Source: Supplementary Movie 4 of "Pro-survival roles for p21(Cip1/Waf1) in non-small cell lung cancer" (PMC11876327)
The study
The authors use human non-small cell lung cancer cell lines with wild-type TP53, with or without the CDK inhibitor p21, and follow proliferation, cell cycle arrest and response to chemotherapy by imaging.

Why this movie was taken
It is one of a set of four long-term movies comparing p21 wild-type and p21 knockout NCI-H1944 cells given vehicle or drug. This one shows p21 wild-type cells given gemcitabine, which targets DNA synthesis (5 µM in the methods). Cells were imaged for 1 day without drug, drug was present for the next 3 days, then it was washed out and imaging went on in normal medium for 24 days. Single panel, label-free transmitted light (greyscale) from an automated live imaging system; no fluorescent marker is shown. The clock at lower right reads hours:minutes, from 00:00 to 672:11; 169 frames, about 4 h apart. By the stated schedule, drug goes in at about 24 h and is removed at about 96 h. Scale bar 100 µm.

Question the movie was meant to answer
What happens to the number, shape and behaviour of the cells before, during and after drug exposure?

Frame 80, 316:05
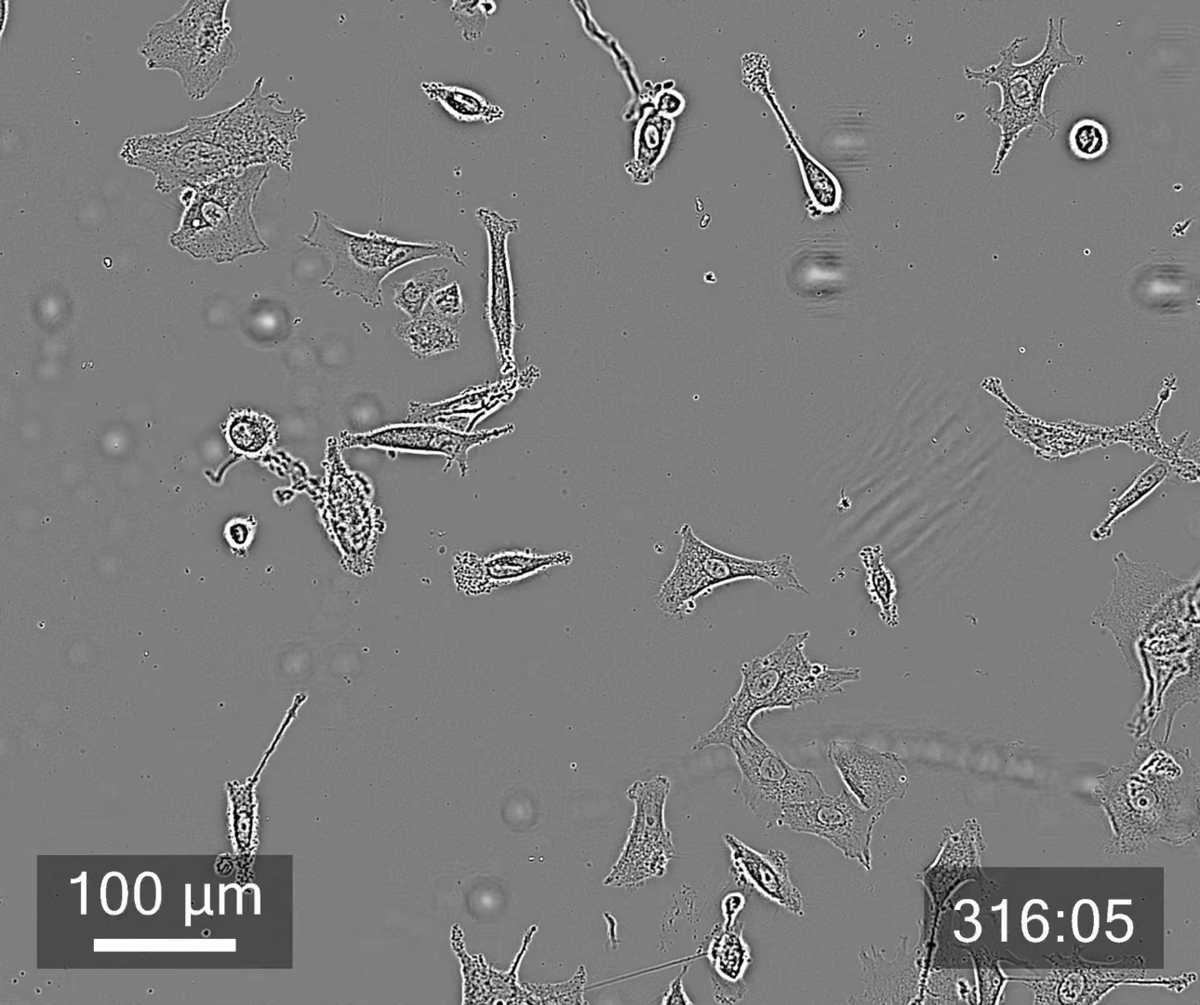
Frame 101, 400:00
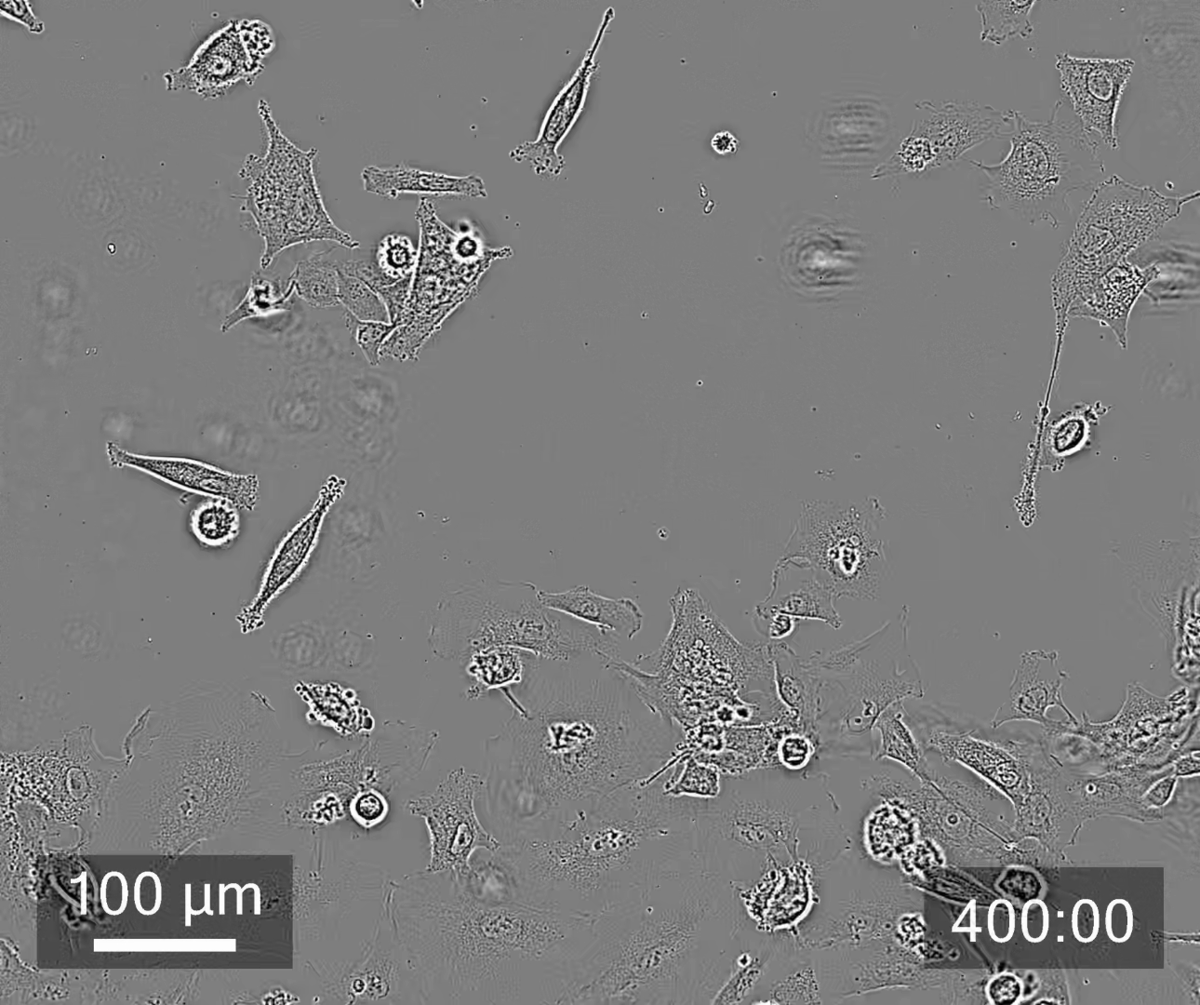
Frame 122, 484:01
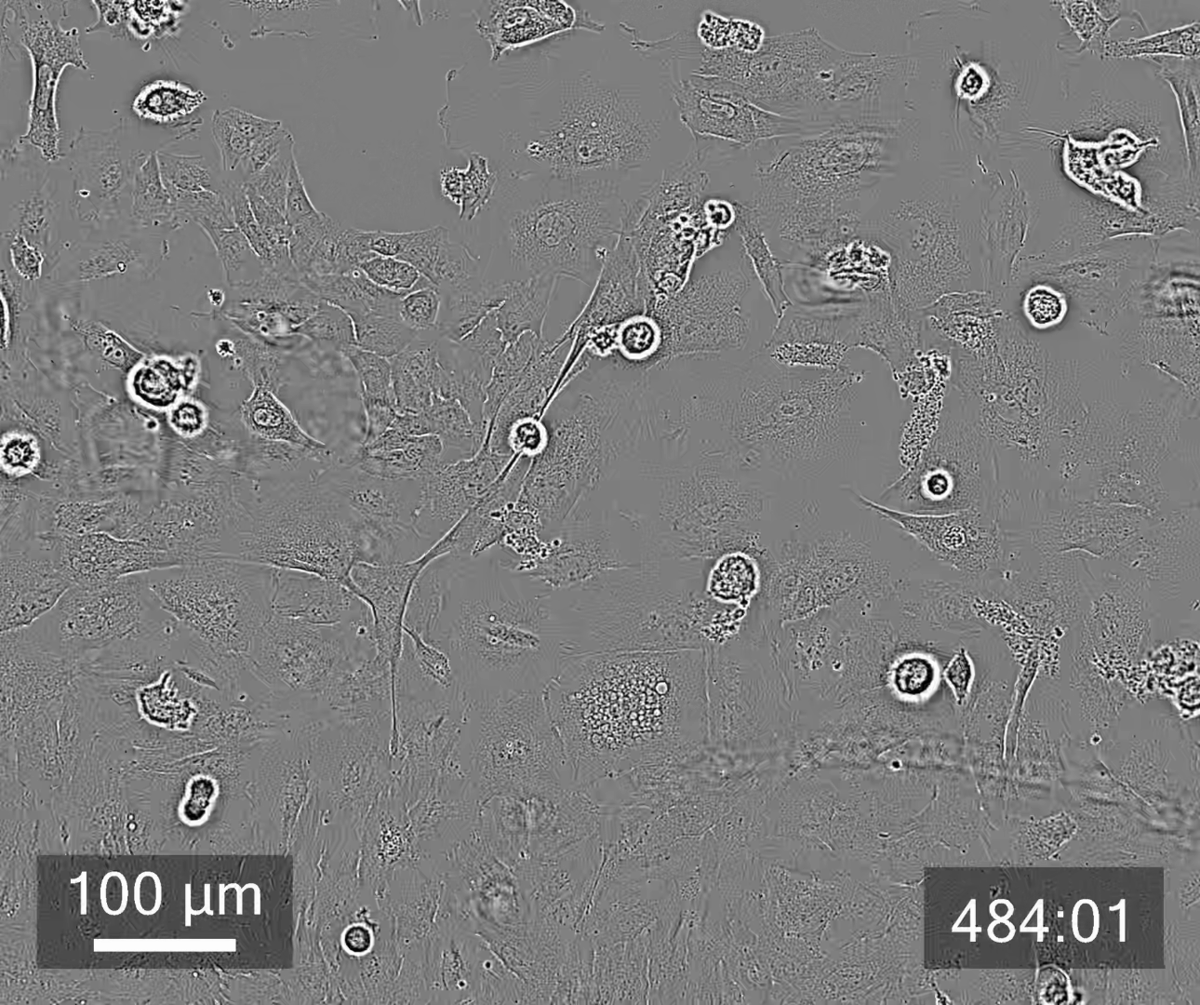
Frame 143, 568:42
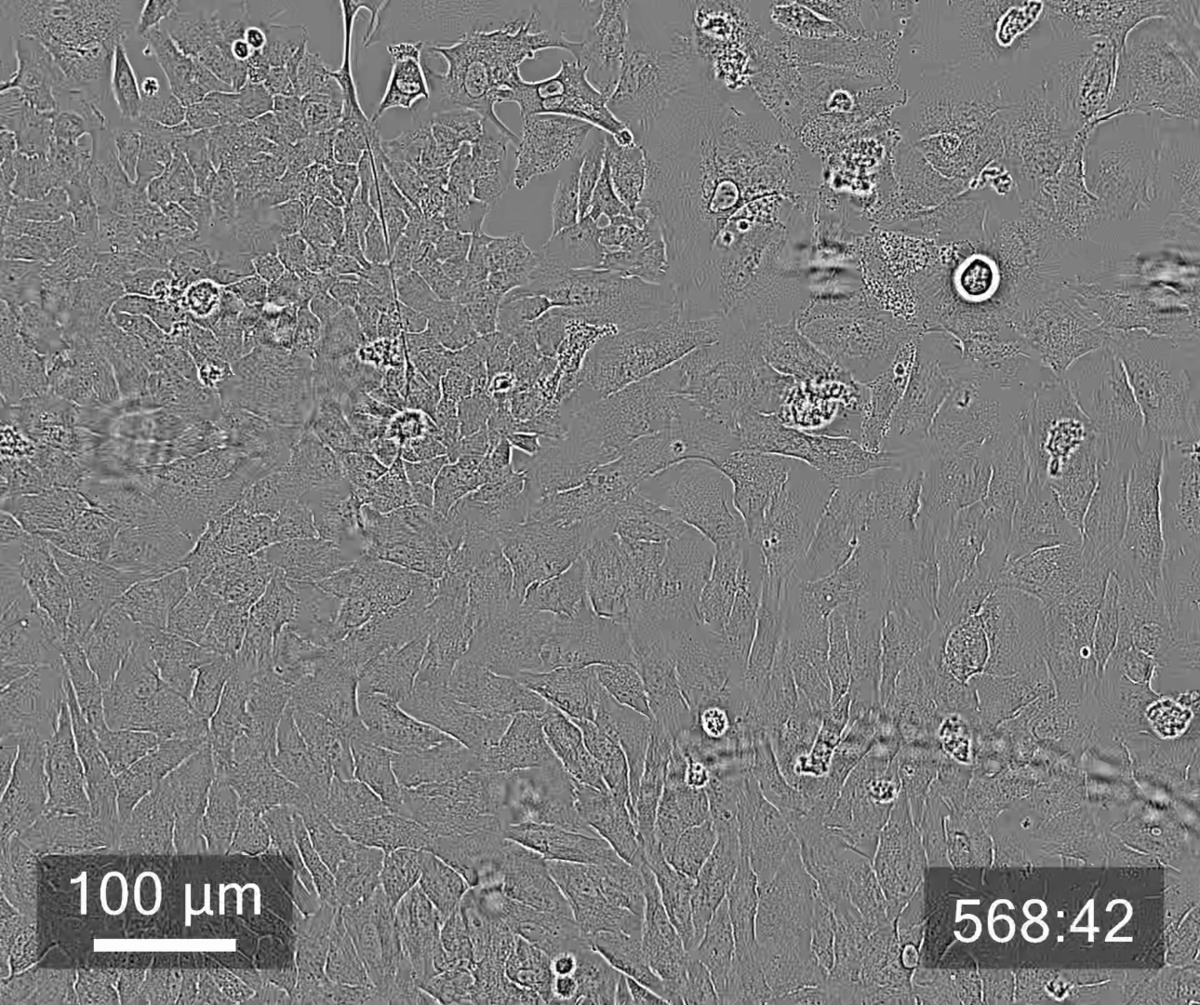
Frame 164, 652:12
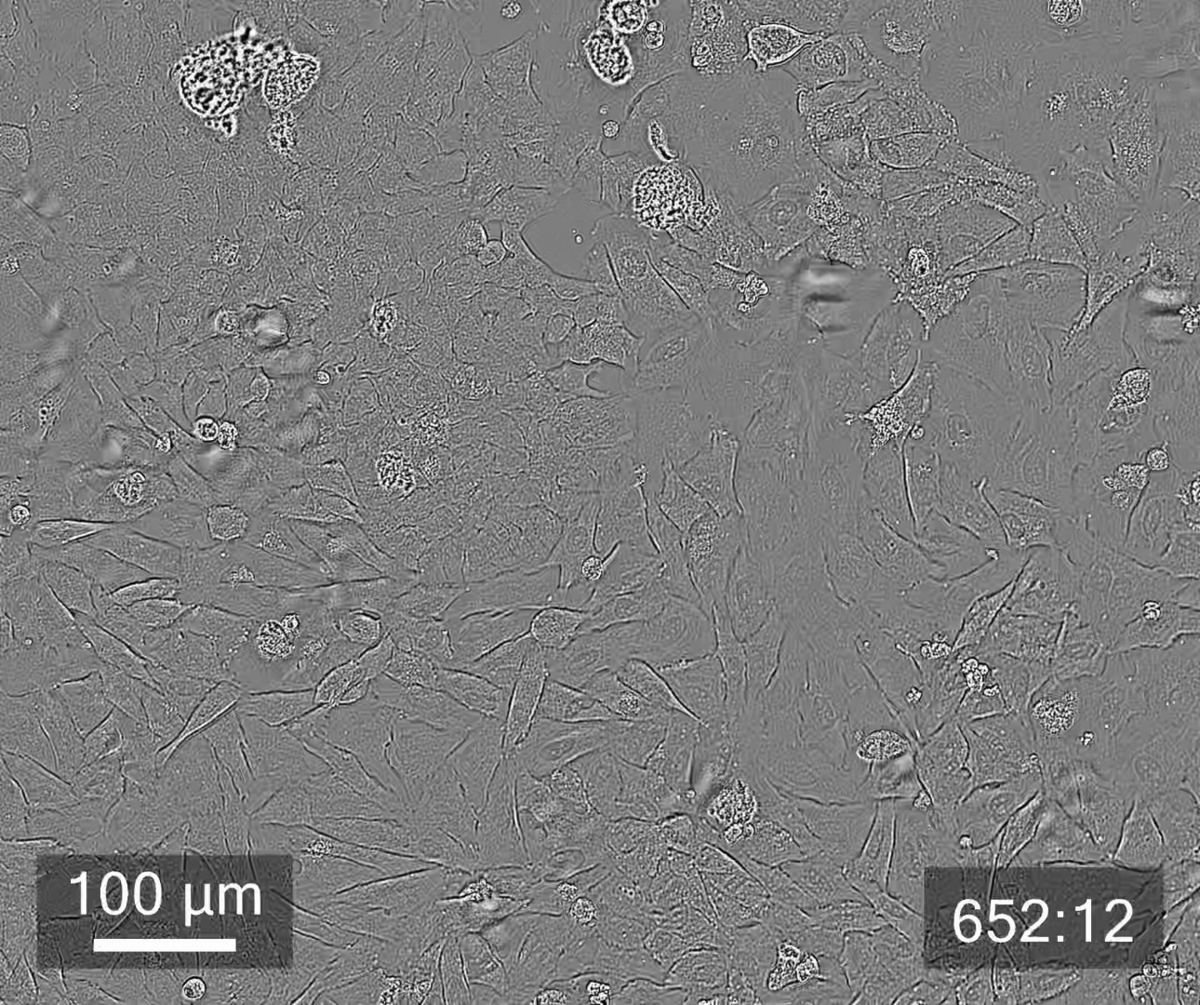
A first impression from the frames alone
A compact small-cell colony grows out of one spot while neighbouring survivors stay large and sparse. Seen: a close-set pair of small cells at 268 h, three at 316 h, about six at 400 h and a cobblestone sheet by 528 h that keeps enlarging, while upper-right cells stay broad and granular. The sheet has small cells with visible borders, unlike the flat, nearly featureless layer the same line made at 36 h. Inference: one or a few survivors escaped arrest after nearly two weeks, and their descendants may have inherited a different state. Local crowding alone could also make cells small, and the lineage is not continuous in the frames.

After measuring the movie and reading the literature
Small-cell colony regrows beside a large-cell sheet
In one film of lung cancer cells recovering from gemcitabine, one small-cell colony grows up from a pair of flat cells while a sheet of larger, spread cells moves in from below; the authors already describe these two kinds of regrowth.

What cannot be shown comes first. This is one colony in one field. Clonality, ploidy, p21 state and drug sensitivity were not tested and cannot be from greyscale frames; tracking fails in 16 frames (84-99). No second gemcitabine-treated wild-type field exists to test repetition.

What is seen is still solid. After gemcitabine and washout, most cells in this field die or sit as scattered survivors. A mirror-image pair of flat cells at 268 h can be followed in 16 of 16 frames to 83, becoming three. After the blurred stretch a compact group grows in place, by my eye counts from about 7 cells at 404 h to 17 at 444 h, with mitosis-like doublets in 4 frames. By about 500-520 h it is a cobblestone sheet. Going back, one flat cell is visible in 25 of 25 frames from 168 to 264 h without evident division, and the pair takes its place in the next. It is the best candidate founder, but the division falls in a gap in which debris cleared, and another flat cell had been alongside. I give it 0.55.

The first reader missed a second sheet of larger, spread cells, which enters from the bottom at about 380-396 h and crosses in about 80 h. Its origin is off-screen. In six late frames the colony has more borders than either large-cell region, 6 of 6 each, and is less aligned than the lower-left sheet in 6 of 6. Against this, it is only slightly less aligned than upper-right large cells, and not at frame 160; early frames do not separate the regions at all. The reader's 36 h comparison was subconfluent; confluent vehicle cells also have dense borders and low alignment, so crowding remains a serious rival (0.4). Cell area was not measured, and some neighbours were as small at 268 h.

An inherited state is therefore possible but untested (0.4). The p21 knockout field given drug empties without regrowth, which fits the paper but says nothing about morphology.

The source paper already reports the finding. Its text describes individual colonies with different morphologies, Figure 6b plots the regrowth, and the Supplementary Figure 8D legend describes small, tightly packed cells at top left and larger cells elsewhere, probably this field. I could read that legend but not open the image. Supplementary Figure 9, by legend and text, finds large flat cells from both G1 and G2. All that is left as new is one uncertain lineage and rough timing.

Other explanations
1) Crowding alone makes the cells small (0.4). For: confluent vehicle has fine borders and low alignment; cells tighten as the patch fills. Against: cells were compact compared with the large flat neighbours in open space at 268-412 h, and large cells stay large in a nearly filled field. Limits: judged by eye without areas, and some spindle neighbours at 268 h are about as small.
2) Inward migration or merging contributes (0.2-0.25). For: survivors are motile and identities blur in frames 84-99. Against: no stream of small cells entering was seen, and counts rise in place with mitosis-like doublets.
3) The frame-68 pair is two neighbours that met, not sisters (0.35). For: second flat cell alongside in frames 58-65, several cells near in frame 67, about 4 h gap. Against: mirror symmetry, shared straight border, lone flat cell in frame 67.
4) Focus or processing artefact (under 0.05). Out-of-focus smudges and frame jumps up to 35 px exist, but outlines are seen across dozens of frames.

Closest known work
PMC11876327 (source, opened): nearest known. Same experiment, both colony morphologies, and the G1/G2-origin and ploidy questions. Left as new: only one uncertain founder backtrack, the approximate counts and the sheet's speed.
PMC12132365 (opened, targeted passages): quiescence-senescence continuum after etoposide; same question of which arrested cells can re-enter the cycle; the passages read do not concern colony morphology.
PMC8773639 (opened, targeted passages): NSCLC phenotypic switching under cisplatin, modelled at population level, no colony tracking in passages read.
PMC5177773, PMC9012005 (abstracts only): giant cells giving rise to regrowth; here the candidate founder is a modest flat cell with two similar apparent daughters.
PMC10616253 (abstract only): cisplatin persister signature in lung adenocarcinoma lines.

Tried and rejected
Local-std cover map as true confluence: halos inflate it (0.35 at frame 92; 0.18 in the nearly empty KO field), so used only for relative timing. Local-std map at frame 150 failed to outline the colony because rounded cells dominate. Alignment and border measures at frames 104-112 failed to separate regions; alignment late fails against the upper right at frame 160. Lineage through frames 84-99 by eye: identity lost. Counts and areas in the late sheet: not attempted, borders incomplete. Supp. Fig. 8D image: could not be displayed. Literature searches gave nothing closer than the source. My first version said the colony cells were much smaller than neighbours in open space; withdrawn, since area was not measured and some spindle neighbours are similar.

